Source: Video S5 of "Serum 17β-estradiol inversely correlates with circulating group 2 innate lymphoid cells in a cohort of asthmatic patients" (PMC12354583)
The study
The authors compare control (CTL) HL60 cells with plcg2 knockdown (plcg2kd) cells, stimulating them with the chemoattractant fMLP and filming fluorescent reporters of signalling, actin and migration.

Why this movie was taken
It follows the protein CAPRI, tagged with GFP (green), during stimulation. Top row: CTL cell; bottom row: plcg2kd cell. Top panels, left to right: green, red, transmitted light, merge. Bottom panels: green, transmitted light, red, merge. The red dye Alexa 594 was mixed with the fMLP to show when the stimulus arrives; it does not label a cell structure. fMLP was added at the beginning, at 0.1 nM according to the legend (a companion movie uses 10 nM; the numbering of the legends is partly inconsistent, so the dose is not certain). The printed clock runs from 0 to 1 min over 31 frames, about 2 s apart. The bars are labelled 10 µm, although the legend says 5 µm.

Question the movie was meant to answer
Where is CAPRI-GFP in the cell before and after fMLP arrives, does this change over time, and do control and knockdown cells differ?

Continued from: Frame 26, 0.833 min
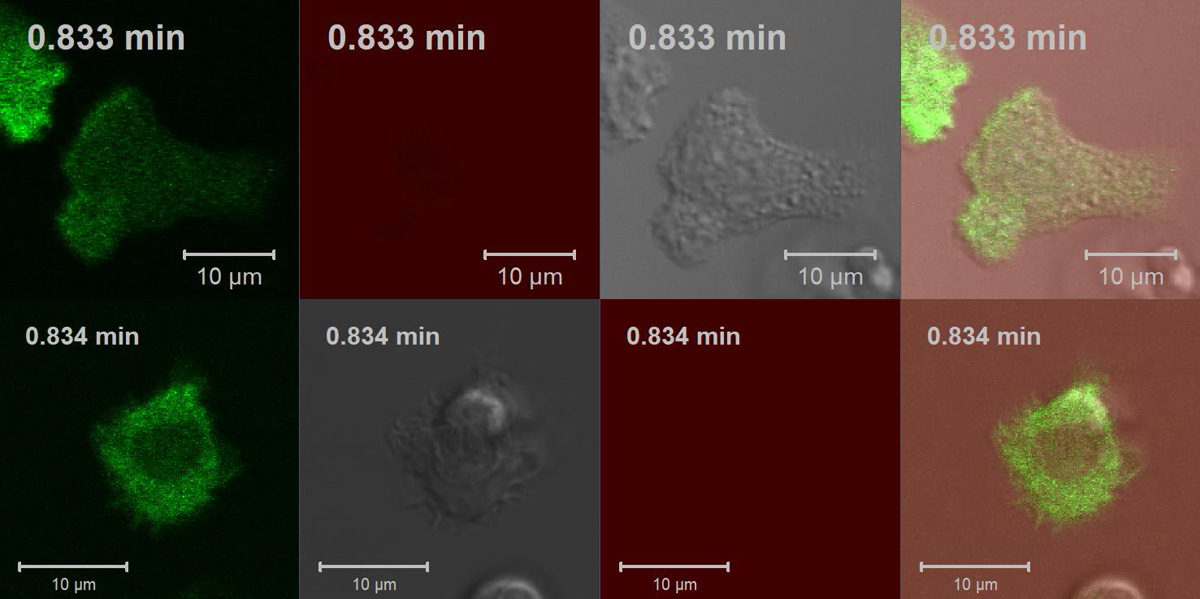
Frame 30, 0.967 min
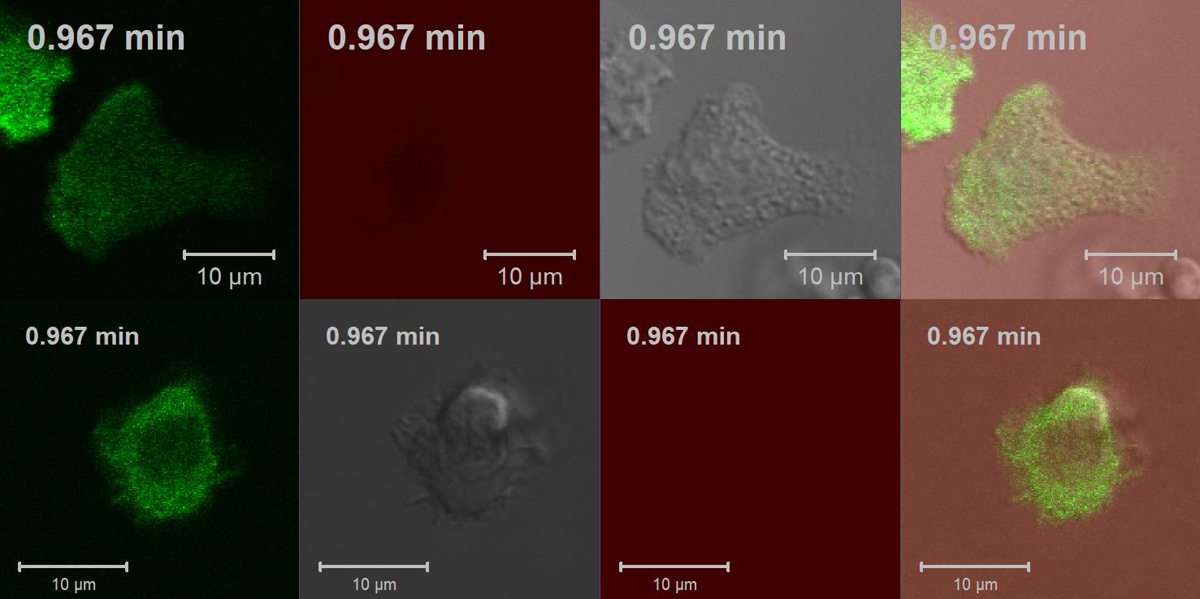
About 56 seconds after fMLP arrived, the control cell is merging its two lobes into one broad leading front. Over the last eight seconds the margin in the notch advances about two micrometres, roughly twice as far as the edge of the lower lobe, so the gap fills. My earlier reading of competing protrusions now looks like a passing stage: actin assembly has probably spread into the gap. The narrow end stays dim and shortens by less than half a micrometre, too little to establish a contracting rear.

CAPRI-GFP no longer marks the lower lobe as a distinct knob, and that lobe excludes less tracer, so it has probably flattened as it spread. Along the front of the upper lobe the narrow line persists, slightly weaker, at about 1.5 times the mid-cell level, which keeps local membrane binding possible. Elsewhere along the new front the brighter signal is broad and patchy.

The knockdown cell keeps its cytoplasmic CAPRI ring; its upper protrusion has drawn back by over half a micrometre and its outline is rounder, with a possible focus contribution. Its edge remains unenriched. The control edge thus carries more CAPRI than the knockdown edge, but two differently shaped cells do not show that PLCγ2 is the reason.

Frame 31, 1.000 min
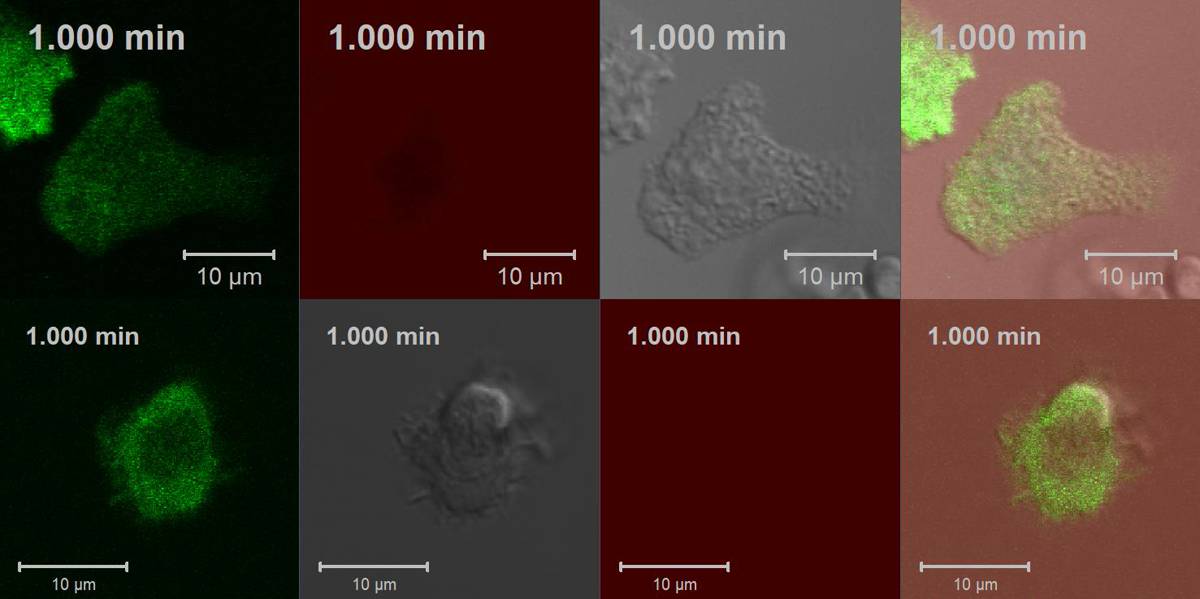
As the movie ends, about 58 seconds after fMLP arrived, the control cell's merged front is still broad and its middle has edged forward by roughly half a micrometre. This small step continues the filling of the notch and fits actin assembly spreading along one front. CAPRI-GFP is more even between front and body, with only a weak line left at the upper lobe. The body also excludes the tracer more strongly, so thickness or focus probably contributes again. The narrow end has not shortened further, which gives no support to rear contraction.

The knockdown cell draws in a little: its upper protrusion recedes again, its side fringe dims and its footprint returns to about its starting size, reversing the early spreading. The cytoplasmic CAPRI ring beside the fringe stands out more but remains micrometres wide, so a slightly higher optical section or a thinning fringe explains this better than membrane binding.

Neither cell shows a continuous, sustained CAPRI rim. In the companion 10 nM movie, a control cell gathers a far stronger cortical band within about four seconds of stimulation, so the limited response here fits a low dose. Ca2+ was not measured in these cells, although companion Fluo-4 movies show an abrupt rise in most control cells at 10 nM and none at 0.1 nM. PLCγ2's role therefore stays open.

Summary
FMLP acts through a Gi-coupled receptor that, in neutrophils, drives Ras, PI3K, actin assembly and PLC-dependent Ca2+ release. In other work, Ca2+ and membrane phospholipids bring CAPRI to the plasma membrane, where it turns Ras off, and CAPRI also sits at the front of migrating cells (PMC9630474). Here both cells began with mainly cytosolic CAPRI-GFP, and fMLP arrived by 0.033 min.

Both cells spread by roughly a tenth by 0.200 min. The control cell's CAPRI-rich band at its broad end weakened by 0.133 min; CAPRI in the front's outer micrometre then rose from about 0.9 to 1.2 times the interior at 0.200 min and fell back by 0.333 min. CAPRI gathered at one shoulder before a bulge rose there by 0.433 min. A narrow marginal band reached about twice mid-cell level around 0.533–0.567 min. The cell formed two lobes by 0.700 min and merged them into one broad front by 0.967–1.000 min, probably as actin assembly shifted and spread. Part of the CAPRI pattern may come from focus or organelle-free cytoplasm.

The knockdown cell kept a wide cytoplasmic ring of CAPRI around the probable nucleus, with no edge enrichment. After spreading early, it drew back to about its starting footprint by 1.000 min. Ca2+, Ras and actin were not measured in these cells.

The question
The movie answers the question partly. CAPRI-GFP is mainly cytosolic before fMLP (0.000 min), with a front band in the control, and most stays in the cytoplasm through 1.000 min. In the control its distribution changes: a weak, patchy marginal enrichment peaks at about 0.200 min, and stronger enrichment follows at the shoulder and ruffling front from about 0.300 min, weakening by 1.000 min. No continuous rim forms. The knockdown ring persists and its edge never stands out. The cells therefore differ in edge CAPRI as well as shape change, but focus, thickness and cell shape could contribute. The companion 10 nM control cell shows a far stronger cortical band, about four seconds after stimulation, so the response here is small, as a low dose would predict. One cell of each kind, an uncertain dose and no membrane marker leave PLCγ2's role unresolved.

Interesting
First, CAPRI gathers at the control's shoulder by 0.300–0.333 min, just before a bulge rises there. A Ras inhibitor may be drawn to a site where Ras, PI3K and actin are starting up, limiting that protrusion; alternatively, the strip is granule-free cytoplasm. The order is visible, the cause is not. Ratio imaging against a cytosolic fluorescent protein, a C2-domain mutant and Ras and F-actin reporters would separate these.

Second, the control cell resolves two lobes into one front (0.700–1.000 min), the notch margin advancing about two micrometres in eight seconds. Its protrusion sites may compete and then become linked as Ras–PI3K and actin activity spreads. The shape change is clear, but its dependence on fMLP is uncertain. Vehicle-treated controls would test this.

Third, CAPRI fills the lower lobe at 0.700 min but forms a narrow line on the upper lobe at 0.833 min. The first looks like cytoplasm, the second more like membrane or cortex. A membrane dye or TIRF would tell whether one cell holds two kinds of CAPRI enrichment at once; my confidence in this is low.

